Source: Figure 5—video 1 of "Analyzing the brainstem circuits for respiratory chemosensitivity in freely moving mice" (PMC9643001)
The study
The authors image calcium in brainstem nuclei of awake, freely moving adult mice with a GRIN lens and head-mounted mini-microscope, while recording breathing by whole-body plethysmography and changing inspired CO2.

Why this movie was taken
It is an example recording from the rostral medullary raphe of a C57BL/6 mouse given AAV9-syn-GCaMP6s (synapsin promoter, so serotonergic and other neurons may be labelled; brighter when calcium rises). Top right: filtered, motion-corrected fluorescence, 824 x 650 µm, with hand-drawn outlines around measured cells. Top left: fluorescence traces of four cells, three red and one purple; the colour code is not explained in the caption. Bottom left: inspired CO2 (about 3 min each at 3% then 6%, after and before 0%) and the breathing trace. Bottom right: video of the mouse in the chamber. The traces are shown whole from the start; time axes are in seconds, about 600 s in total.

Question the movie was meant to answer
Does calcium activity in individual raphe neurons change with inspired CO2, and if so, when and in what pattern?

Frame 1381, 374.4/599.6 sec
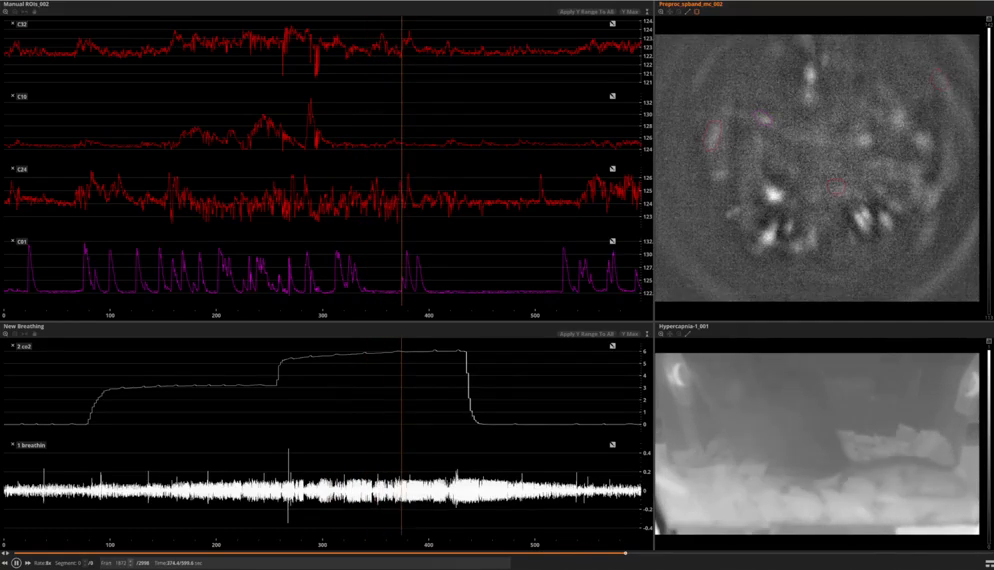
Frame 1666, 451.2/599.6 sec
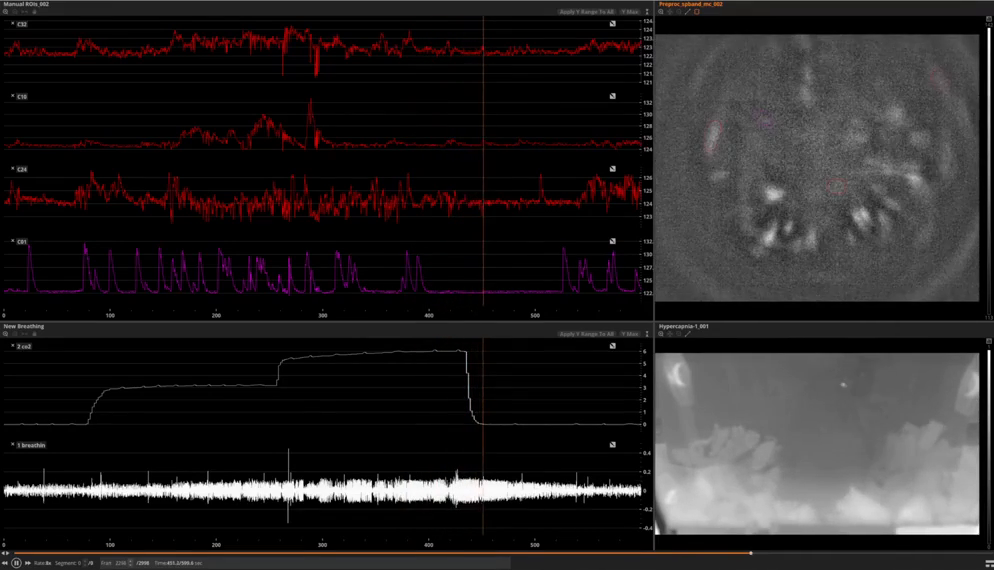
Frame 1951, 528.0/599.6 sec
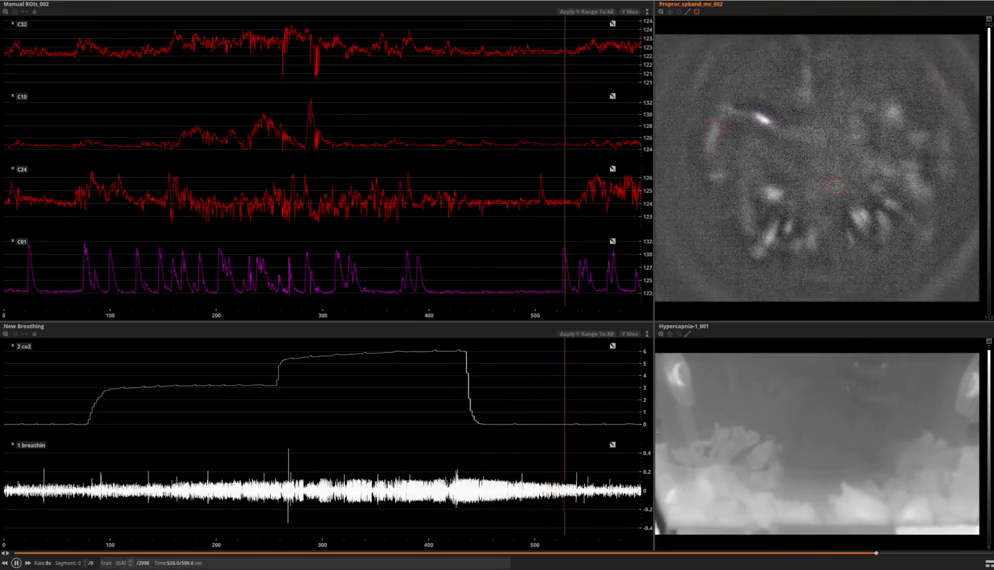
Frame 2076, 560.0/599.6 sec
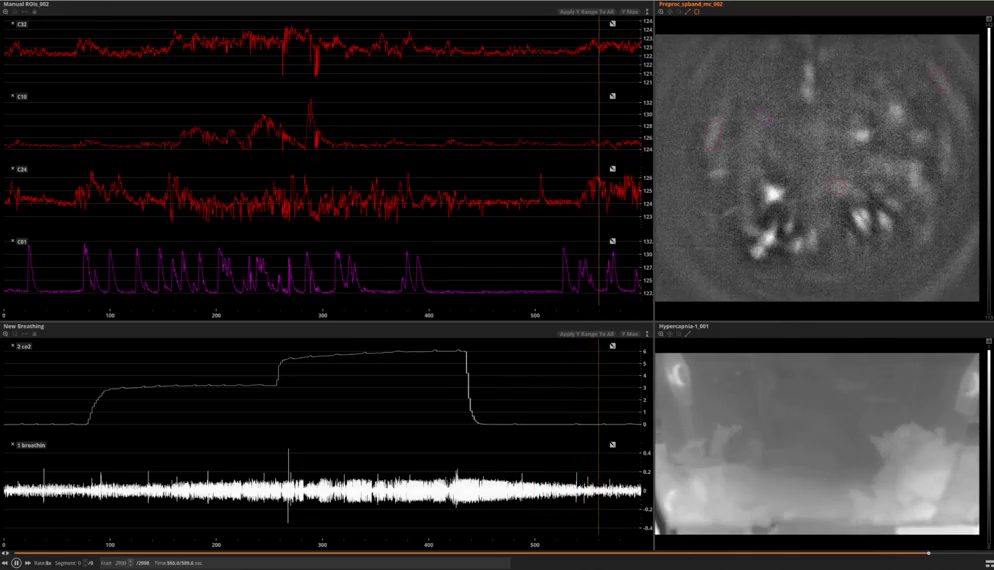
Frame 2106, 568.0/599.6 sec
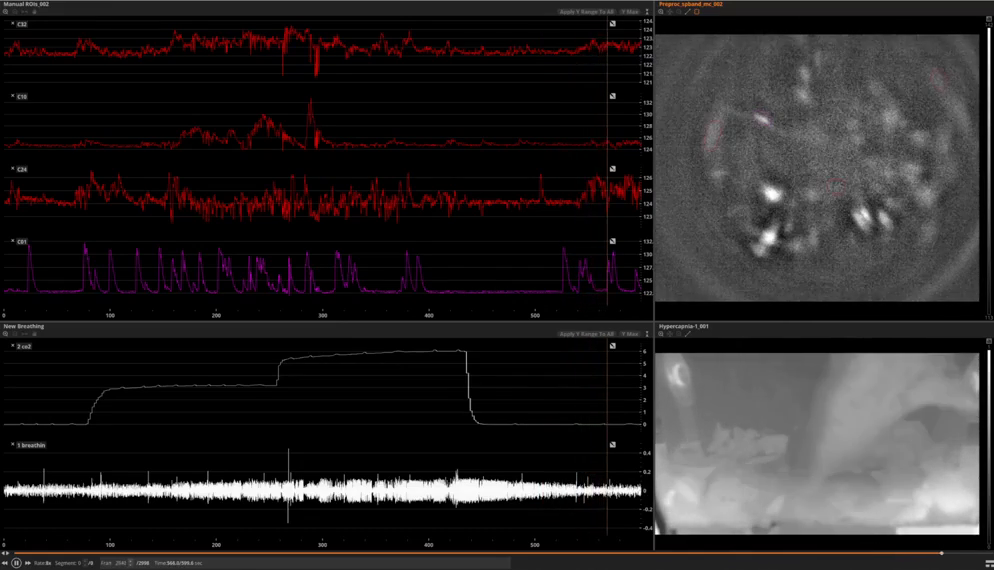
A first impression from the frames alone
C01 is silent for about 130 s, from peak CO2 through washout, and restarts as breathing nears baseline. Frames and trace: C01 bursts often in the 3% step and less often in early 6%. After about 390 s its soma and process stay dark while the CO2 reading is still at its maximum. It restarts with a full-size transient near 526 s. The soma and process return in the same place, so loss of the cell or a permanent focus loss is unlikely. Inference: strong or lingering hypercapnia may recruit inhibition (for example local GABA) or adaptation in a cell that moderate CO2 leaves active. The silence ends closer to the end of the breathing after-response than to gas removal, so it may follow brain CO2 or respiratory drive rather than inspired CO2. The alternative is behavioural state, because the mouse seems still from about 428 s. However, the silence began while the mouse was still moving.

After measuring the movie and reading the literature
One brainstem cell pauses after high carbon dioxide
In one mouse and one trial, a single brainstem raphe neuron stopped firing for about 135 seconds, from late strong carbon dioxide into fresh air; the published figure already shows the pause, and the recording cannot say whether the gas or the mouse's stillness caused it.

What cannot be shown comes first. One cell, in one mouse, paused once. Repeat trials, EEG, brain pH and GABA blockade are absent, so the cause is untested.

The pause itself is real. C01's soma and process are dark from about 392 to 527 s, within 2.7 noise SD, and then return at the same spot at full size. Neighbours stay visible and the field barely shifts. The gap of 139 s between event peaks compares with 52 s and 44 s for the next longest of 28. About 45 s lies in 6% CO2 and 90 s in washout. Event rate did not drop in early 6% (4.0 per min in 3%, 3.9 in 6% until 395 s).

Is the silence unusual for fresh air? The recording answers poorly. With one event in the first 75 s, a 131 s gap has chance 0.17; counting the event at 75 s it is 0.036; using both room-air epochs it is 0.001. Simple return to a sparse resting rate is therefore possible but not well supported.

Behaviour is confounded with the pause. The mouse is stillest from about 430 to 540 s. Signal varies less than in 6% in 10 of 10 field patches, though 3 of 10 medians are higher and a few cells still fire. All five plotted graded cells of this mouse are mostly quiet after CO2. In the serotonergic raphe movie, 3 of 3 plotted inhibited cells restart when movement returns, about 140 s after CO2 removal. Yet C01 stopped while the mouse still moved, had events in 5 of 9 still bins elsewhere against 0 of 8 in the pause (p between 0.005 and 0.44 depending on threshold), and restarted about 15 s before movement. Against that, it had none in 4 still bins before CO2.

A fixed link to breathing drive fails. C01 fired at envelope heights of 7 to 22 px but was silent as breathing went from 23 down to 12 px. A lagging variable could rescue the idea, and none was measured.

The other three raphe adapting cells do not show the pause, and the RTN adapting average rises again after CO2, the rebound the paper describes. C01 is thus atypical for its class.

The nearest known result is the source paper, which plots the whole pause in Figure 5G and Figure 1-supplement 3 and offers suppression by higher CO2 with later rebound. What remains new is small: the length, the missing early rebound, and the timing against stillness. I lean slightly to waning excitation plus a quiet state (about 40%) over a lingering CO2 effect (about 35%), which is not a decision.

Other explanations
1. CO2- or pH-related suppression or adaptation outlasting the gas (about 35%). For: onset in late 6%, points a-c above, and the paper's own class definition. Against: 9 events in 6% before the pause; soma level no lower in the pause (85.0) than in room air (85.2), though this is near the floor of a band-filtered signal; the other 3 raphe adapting cells are active soon after removal. Not tested: pH, GABA, intrinsic adaptation.
2. Quiet rest or sleep as sole cause (about 12%). For: long stillness; pre-CO2 still bins 0 of 4; in fig6-video1, 3 of 3 inhibited raphe cells restart with movement (0.33 to 4.5). Against: points b and c; C01 does not track motion outside the pause (rho 0.01, whereas patch P1 does, rho 0.78 over the whole movie). No EEG.
3. Gating by respiratory drive (about 8%). For: restart as breathing falls. Against: 29 events occurred at envelope heights of 7 to 22 px, and the pause runs from 19 up to 23 and down to 12 px, so a fixed threshold fails; a lagging variable such as brain CO2 stays possible and unmeasured.
4. Optical artefact (about 2%). Against: checks.
Remainder: chance irregularity of a bursty cell.

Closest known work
PMC9643001 (opened, the source): same cell, same trace, same suppression and rebound idea. Left as new: only the measured duration, that the 3 other raphe adapting cells lack it, and its timing against stillness and breathing.
PMC10773801 (opened, passages): same group, RTN and RVLM, same E_A definition with rebound; no raphe recordings and no long post-CO2 pause in the passages read.
PMC7265411 (opened, one passage): dorsal and median raphe serotonin neurons in CO2 arousal; deletion, not single-cell medullary raphe recording.
PMC9280690 (listing only): CO2-sensitive and insensitive brainstem serotonin neurons in patch recordings.

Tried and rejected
Focus loss or drift (rejected). Movement as direct driver (rho 0.01 outside the pause; positive control P1 0.78 over the whole movie). Fixed breathing threshold (rejected). My first argument that room-air sparsity suffices: weakened, since it depends on counting 1 rather than 2 pre-CO2 events and ignores 6 events in the last 74 s. Stillness alone (unlikely but threshold-dependent). Repeat in other adapting cells (0 of 3 raphe). Searches showed no matching post-CO2 raphe pause; titles and abstracts only.

